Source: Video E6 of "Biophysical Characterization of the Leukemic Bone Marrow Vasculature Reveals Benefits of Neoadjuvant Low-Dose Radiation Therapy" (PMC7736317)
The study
The authors use quantitative multiphoton microscopy through the skull bone (calvarium) of live, isoflurane-anesthetized C57BL/6J mice to measure marrow vessel function and the transport of fluorescent agents. Mice are injected by tail vein with GFP+ BCR-ABL B-cell acute lymphoblastic leukemia (ALL) cells; some groups in the study also receive low-dose radiation.

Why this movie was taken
To follow local marrow vessels over time in a mouse bearing ALL. Single view. By the paper's usual colors, green is GFP+ ALL cells and blue is second harmonic signal from bone collagen. Red and white/gray are not defined for this file; they are probably injected vascular tracers (TRITC dextran and/or Qtracker 655). Disease stage and any treatment are not stated. The printed clock runs from 00:00:00 to 00:48:36, read here as h:min:s (about 49 min). Scale bar 100 µm.

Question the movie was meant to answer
How do the vessels and their contents behave over time in leukemic marrow?

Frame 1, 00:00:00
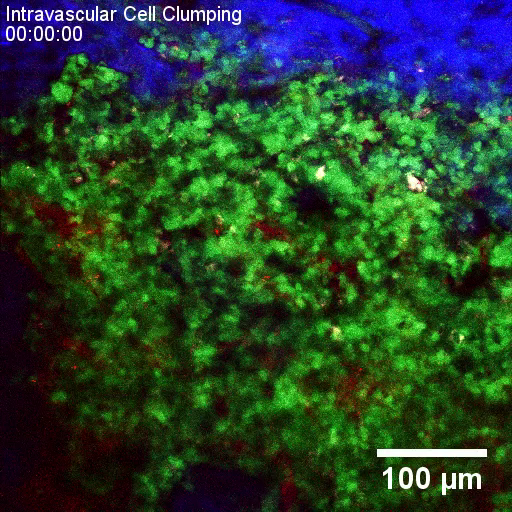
The marrow of the skull is a soft tissue enclosed in bone, drained by wide, thin-walled sinusoids whose leaky endothelium lets blood cells enter and leave. Flow is slow and pressure low, so crowding by cells, inside or outside the lumen, could easily impede perfusion. Here B-cell leukemia cells, marked by GFP, have colonized that space, and the movie asks how the vessels and their contents behave under that load; its printed title points to cells clumping inside vessels.

The disease is already extensive: GFP-positive cells, each roughly 10 µm across, pack the cavity almost edge to edge, up to the collagen-rich bone and into recesses along it. Normal marrow would show a continuous branching network after tracer injection, but here the probable vascular tracer appears only as faint, broken patches between leukemia cells. That fits compressed or poorly perfused sinusoids, though tracer leakage, washout or light loss with depth could also contribute. A few compact, intense deposits sit among the cells, perhaps phagocytes that have taken up tracer, or trapped tracer aggregates. Cell-free dark gaps, one about 30 µm wide, could be unlabelled vessel lumens, fat cells or bone. One frame cannot say which leukemia cells are intravascular; movement will be the test.

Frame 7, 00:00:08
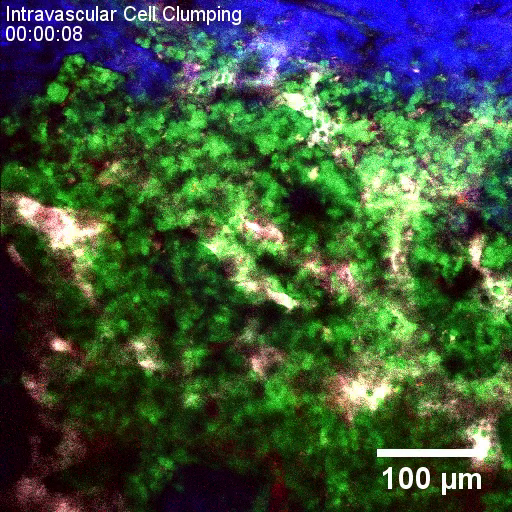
A fresh bolus of vascular tracer, probably from a tail-vein injection, is now reaching this marrow and showing which channels carry blood. By 4 s tracer has entered vessels near the lower-left edge and a few central ones; by 8 s it fills many more, including one against the bone. Such staggered filling suggests that blood takes paths of different length or resistance. The leukemia cells stay in place, so only the plasma compartment has changed.

The tracer fills the patches that were faint before, so those were probably lumens holding older dye. This corrects my earlier reading: their faintness was not good evidence of poor perfusion, since many conduct blood. The filled segments still look irregular and broken, through compression or the optical plane. Near the bone, tracer outlines rounded, cell-sized bodies in a honeycomb, the first sign of crowded cells inside a lumen. The 30 µm dark gap stays unfilled, so it is fat, bone or an unperfused vessel.

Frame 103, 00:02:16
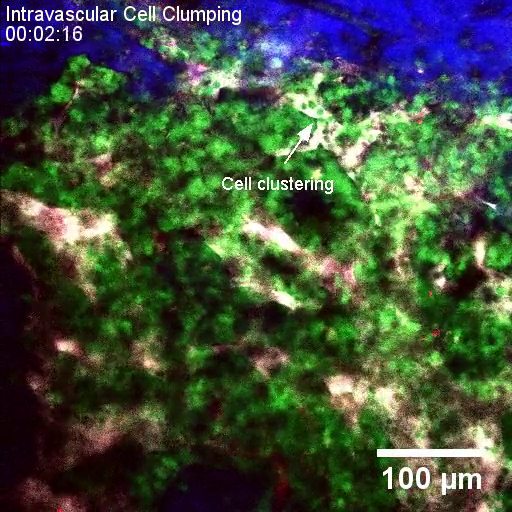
The slower part of this marrow's circulation has now filled, and leukemia cells can be placed inside a vessel. About three quarters of the area that takes up tracer was filled by 8 s and about nine tenths by 32 s. The vessels far from the bone are split: one patch fills with the first channels, while the stretch just beyond it stays nearly empty until about 24 s, then fills to form a broad, mottled band by 30–40 s, with small parts taking up to a minute. A small channel beside a dark gap there brightens equally late. Late filling fits slow or indirect flow, though the band's hazy edges could also mean tracer leaking through sinusoidal endothelium into the spaces between cells.

Near the bone, the vessel now shows as a branching lumen in which tracer surrounds rounded, GFP-positive bodies, the site the authors mark as cell clustering. Plasma still reaches around these cells, so the lumen is crowded but not sealed. Cells persist there, but I cannot follow individuals well enough to say whether they are adherent, trapped or being replaced. The 30 µm gap remains unfilled after two minutes, making merely delayed filling less likely.

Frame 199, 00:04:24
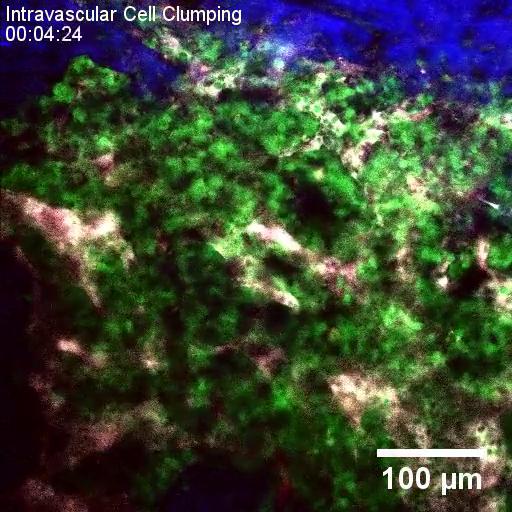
The leukemia cells inside the vessel near the bone appear to be sharing its lumen with plasma in a changing arrangement. At 2:16 parts of its branches were fairly solid tracer. By about 4:04 a honeycomb of rounded, cell-sized bodies extends through the junction and neighbouring branches, and at 4:24 the tracer there is thinner and more broken. More cells lodging or slowly passing through, displacing plasma, would produce this. Tracer still threads between them, so the lumen is not sealed.

A slight change of focal depth could explain part of it; in the band far from the bone, two tracer patches become one segment between about 3:00 and 3:20. The haze around that band does not spread, and tracer between the packed cells away from vessels stays flat, so fast, extensive leakage looks unlikely, though slow leakage remains possible.

Most packed leukemia cells hold their positions, but one patch right beside the bone is losing them from view: a GFP-poor spot about 20 µm across at 3:44 is nearly 30 µm across by about 4:20, while the adjacent bone signal follows the general decline. The cells there may have died, moved out of the plane or lost fluorescence; the frames cannot say which. The 30 µm gap stays unfilled.

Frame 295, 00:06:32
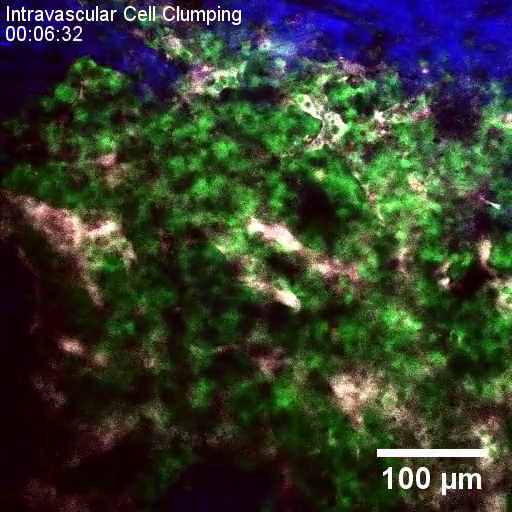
The leukemia cells in the vessel near the bone are being reshuffled, not locked into a fixed plug. The junction and its upper branch are studded with cells at 4:24. By about 5:08 they hold almost continuous tracer with only a few cells, by 5:28 they are crowded again, at 5:48 they are largely plasma-filled, and by 6:32 rounded bodies about 8–10 µm across once more break up the tracer. The neighbouring packed cells hold their places meanwhile, so focal drift alone is a poor explanation. This corrects my suggestion that cells were progressively accumulating. Clusters probably arrive, pause and move on in slow, intermittent flow, though I cannot show direction or follow individuals.

Some bodies are GFP-bright and others dark, so normal blood cells may be mixed in, or dim leukemia cells. The branch leading deeper from the junction loses tracer after 5:48, perhaps because cells displace plasma there or its plane shifts slightly.

Beside the bone, the patch without visible leukemia cells widens from about 30 to 40 µm by 5:52, then holds that size; tracer in it also fades faster than nearby, so this could be local loss of cells or of signal. The slow-filling band dims, but bone signal falls too. The band loses more than bone does, so tracer may be clearing there, with part of the fading due to weaker light.

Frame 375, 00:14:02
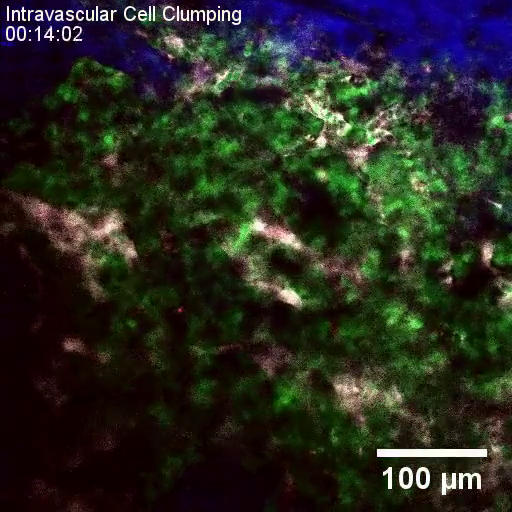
The crowded vessel near the bone keeps exchanging plasma and cells, and the exchange now reaches a neighbouring branch. Its junction holds broad tracer with fewer visible cells at 6:52–7:24, then narrows and breaks up by 7:44. At 8:57 rounded bodies, several GFP-positive, stud the upper branch, while a nearly solid tracer segment about 30 µm long appears just beyond the junction. That segment is still filled at 9:58, is broken by cells at 10:59, is broad again by 13:01, and is interrupted once more by GFP-positive bodies at 14:02. So plasma and cells alternated there more than once within five minutes. Leukemia cells probably lodge and release intermittently, diverting plasma between branches; a small depth shift could add to the change.

The larger central vessels keep their courses and the 30 µm gap remains unfilled. The left sinusoid also changes little, so the rearrangement is local. Tracer fades widely by 14:02, but bone signal has fallen to about half its starting level, and collagen's second harmonic signal does not bleach like a dye. Light delivery or depth has therefore worsened, and the fading cannot be read as tracer clearance alone.

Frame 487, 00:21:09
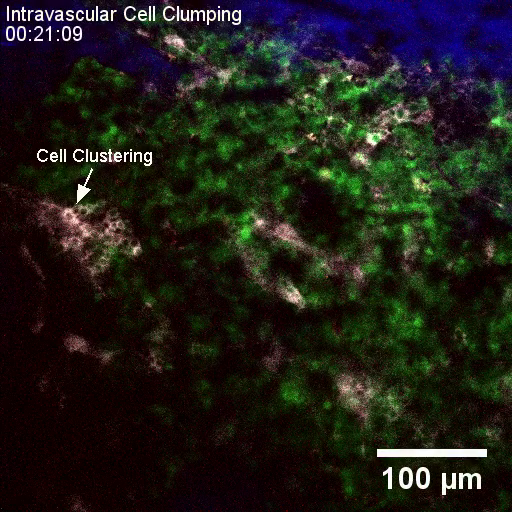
Cell crowding is not confined to the vessel near the bone: the wide sinusoid at the left of this marrow, among the first to fill, is now packed with cells too. It holds fairly continuous, faintly dimpled tracer through 15:03. By 16:04 the tracer in its side lobe has roughly halved and rounded bodies roughly 8–10 µm across indent it, and a dense honeycomb develops at the site the authors mark. The onset is abrupt, and the image sharpens in the same minute, so a shift in depth may have revealed cells already there.

The arrangement changes between 18:06 and 19:07, then largely freezes: from 19:07 to 21:09 most rings of tracer in the lobe stay in the same places. These cells are probably lodged rather than streaming past. Most bodies look GFP-dark, but GFP is weak in this region, so they could be leukemia cells or normal blood cells.

Near the bone, the junction regains broad tracer at 18:06, is studded with cells at 20:08, and by 21:09 its upper branch has lost much of its tracer while the neighbouring branch stays honeycombed. That vessel keeps rearranging while the left pack holds still, so cells are not retained equally everywhere. The central vessels remain mostly plasma-filled.

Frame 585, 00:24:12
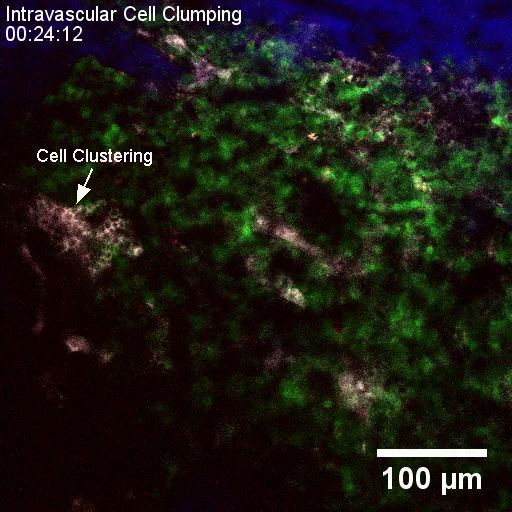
Plasma is being displaced from part of the crowded vessel near the bone, while the left sinusoid holds an almost motionless cell pack. At 21:09 the branch beyond the bone-side junction carries bright tracer around GFP-positive bodies. This thins by 22:10 and is reduced to scattered fragments by 23:11, as tracer outlines cells in the upper branch again. By 24:12 that outline is mostly a thin streak about 35 µm long, perhaps plasma squeezed between cells and the wall. The upper branch's brief recovery supports shifting obstruction rather than a permanent plug, though a small focal shift may contribute, since one arm of the central vessel loop also thins.

In the left sinusoid, the tracer rings keep nearly the same places from minute to minute through 24:12, both in the side lobe and in the main channel. Much the same arrangement has now lasted about five minutes, so most of these cells are probably the same ones, lodged against each other or the wall. Tracer still outlines them, so plasma surrounds the pack, but whether any flows through is not shown. Adhesion, jamming or locally stopped flow would each hold cells like this. The other central arm stays filled with tracer, so plasma loss is uneven.

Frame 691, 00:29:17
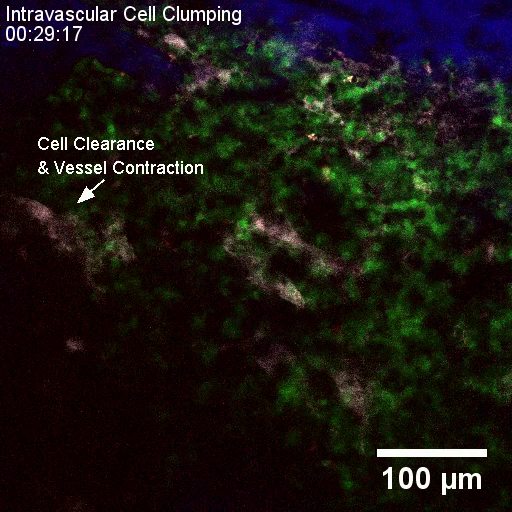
The left sinusoid loses its visible cell pack within about a minute, and its tracer dims and narrows. The rings are still in place at 25:13; by 26:14 they are gone and the tracer is smooth. At mid-channel the well-filled width falls from about 33 to 22–24 µm by 27:15–28:16, but faint tracer still covers most of the former outline, including the side lobe, which partly brightens again around GFP-positive bodies by 29:17.

The authors label this clearance and vessel contraction. If it is real, marrow sinusoids generally lack a continuous smooth-muscle coat, so passive recoil is likelier than active constriction: cells that held the thin wall open leave, and surrounding tissue presses inward. But fine channels beside and below this sinusoid vanish in the same minute, and the leukemia cells next to it change pattern then too, while those on the far side of the marrow do not. Either this part of the tissue moved, perhaps in depth, or its vessels emptied together. The frames do not separate clearance from a different slice through the vessel.

Meanwhile, the central loop's thinned arm regains tracer from 27:15, and the bone-side junction again shows tracer around GFP-positive bodies by 28:16. Intermittent, reversible crowding therefore still fits that vessel.

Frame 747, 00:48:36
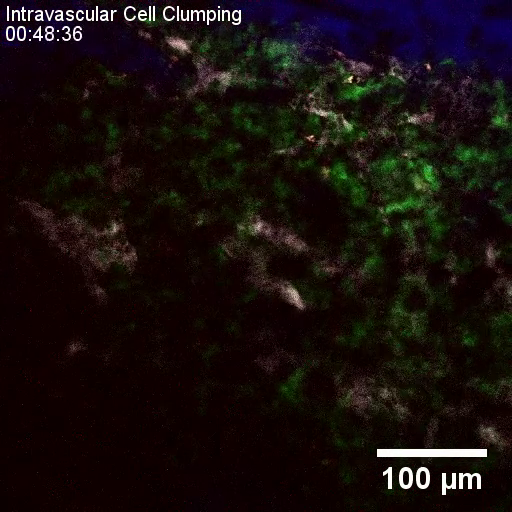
The left sinusoid fills with tracer again, so whatever dimmed it was at least partly reversible. By 32:20 tracer spans its main channel and side lobe once more, and by 36:24 mid-channel is back to about 30 µm. The tracer pattern does not resemble the former pack, so the vessel's contents or the plane through it have changed. Cell-sized dark gaps are visible again by 36–38 min, mostly in the side lobe, and persist at 48:36. Plasma probably refilled a thin-walled vessel and cells lodged later, but the fine channels below that disappeared with the pack do not return. That weakens recoil and reopening as the whole explanation and keeps a lasting shift in depth possible.

The bone-side vessel also cycles: its tracer is sparse at 38:26, outlines rounded bodies by 44:32, and is partly a thin streak at 48:36. Far from the bone, the lower-right sinusoid fades almost completely by 36–40 min and regains tracer from 42:30, another loss and return of plasma or of the plane through it. One arm of the central loop shortens while the other stays filled.

A small tracer patch above the left sinusoid is visible again by 33:21, as it was in the first quarter hour. Widespread GFP dimming is not evidence of leukemia-cell loss, since bone dims too, and the 30 µm gap never fills.

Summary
Marrow sinusoids are wide, thin-walled, low-pressure vessels. Here they run through marrow packed with GFP-positive leukemia cells, and their lumens are shared unevenly between plasma and cells. Tracer filled about three quarters of the visible channels by 8 s and nine tenths by about 32 s. A band far from the bone stayed nearly empty until about 24 s, suggesting slow or indirect flow. From the first minutes tracer outlined rounded, partly GFP-positive bodies inside a vessel near the bone, which then alternated between plasma-filled and cell-studded states over tens of seconds to minutes. The left sinusoid behaved differently: a cell pack visible from 16:04 kept nearly the same arrangement from about 19:07 to 25:13, then vanished within a minute as the vessel dimmed and its well-filled mid-channel width fell from about 33 to 22–24 µm. Tracer spanned it again by 32:20. A central vessel stayed mostly plasma-filled. Beside the bone, a patch without visible leukemia cells grew from about 20 to 40 µm between 3:44 and 5:52, for reasons the movie does not show. Bone signal falls about fivefold by the end, so late dimming says little about biology.

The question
The movie answers partly. Perfused vessels in this leukemic marrow are not fixed pipes: cells crowd inside them, churning in one and lodging for minutes in another. The best evidence is the bone-side vessel at 2:16–14:02, when most surrounding cells held their places, and the left pack at 19:07–25:13. The labelled clearance and contraction is less certain, because neighbouring tissue changed and fine channels disappeared in the same minute, and those channels did not return. The movie does not show flow speed or direction, or the fate of individual cells. Tracer between the packed cells did not build up visibly, so extensive early leakage looks unlikely, but slow leakage remains unmeasured. With one mouse, no matched healthy control and unknown treatment, it cannot attribute this behaviour to leukemia.

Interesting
1. The left sinusoid dimmed and narrowed as its cell pack vanished (26:14–29:17), then refilled. Its calibre may depend on its contents, with packed tissue pressing a thin wall inward; a shift of tissue or depth could produce much the same view. I am confident in the change and unsure of the cause. Repeated z-stacks with labelled endothelium would separate these.

2. Many bodies in the left pack look GFP-dark (21:09). Normal leukocytes may join the clusters, since at 8–10 µm these bodies seem large for mouse red cells. Confidence is low, because GFP is weak there. Labelling CD45, Ter119 and platelets in vivo, with a second leukemia marker, would identify them.

3. Neighbouring vessels hold cells differently: the bone-side vessel rearranges within a minute, the left pack stayed put for about six minutes, and one central arm stayed filled with plasma. Local flow, jamming or endothelial adhesion may decide how long cells stay. I am fairly sure of the difference, not its cause. Line-scan velocity in each vessel, before and after blocking VCAM-1/VLA-4 or selectins, would test this.

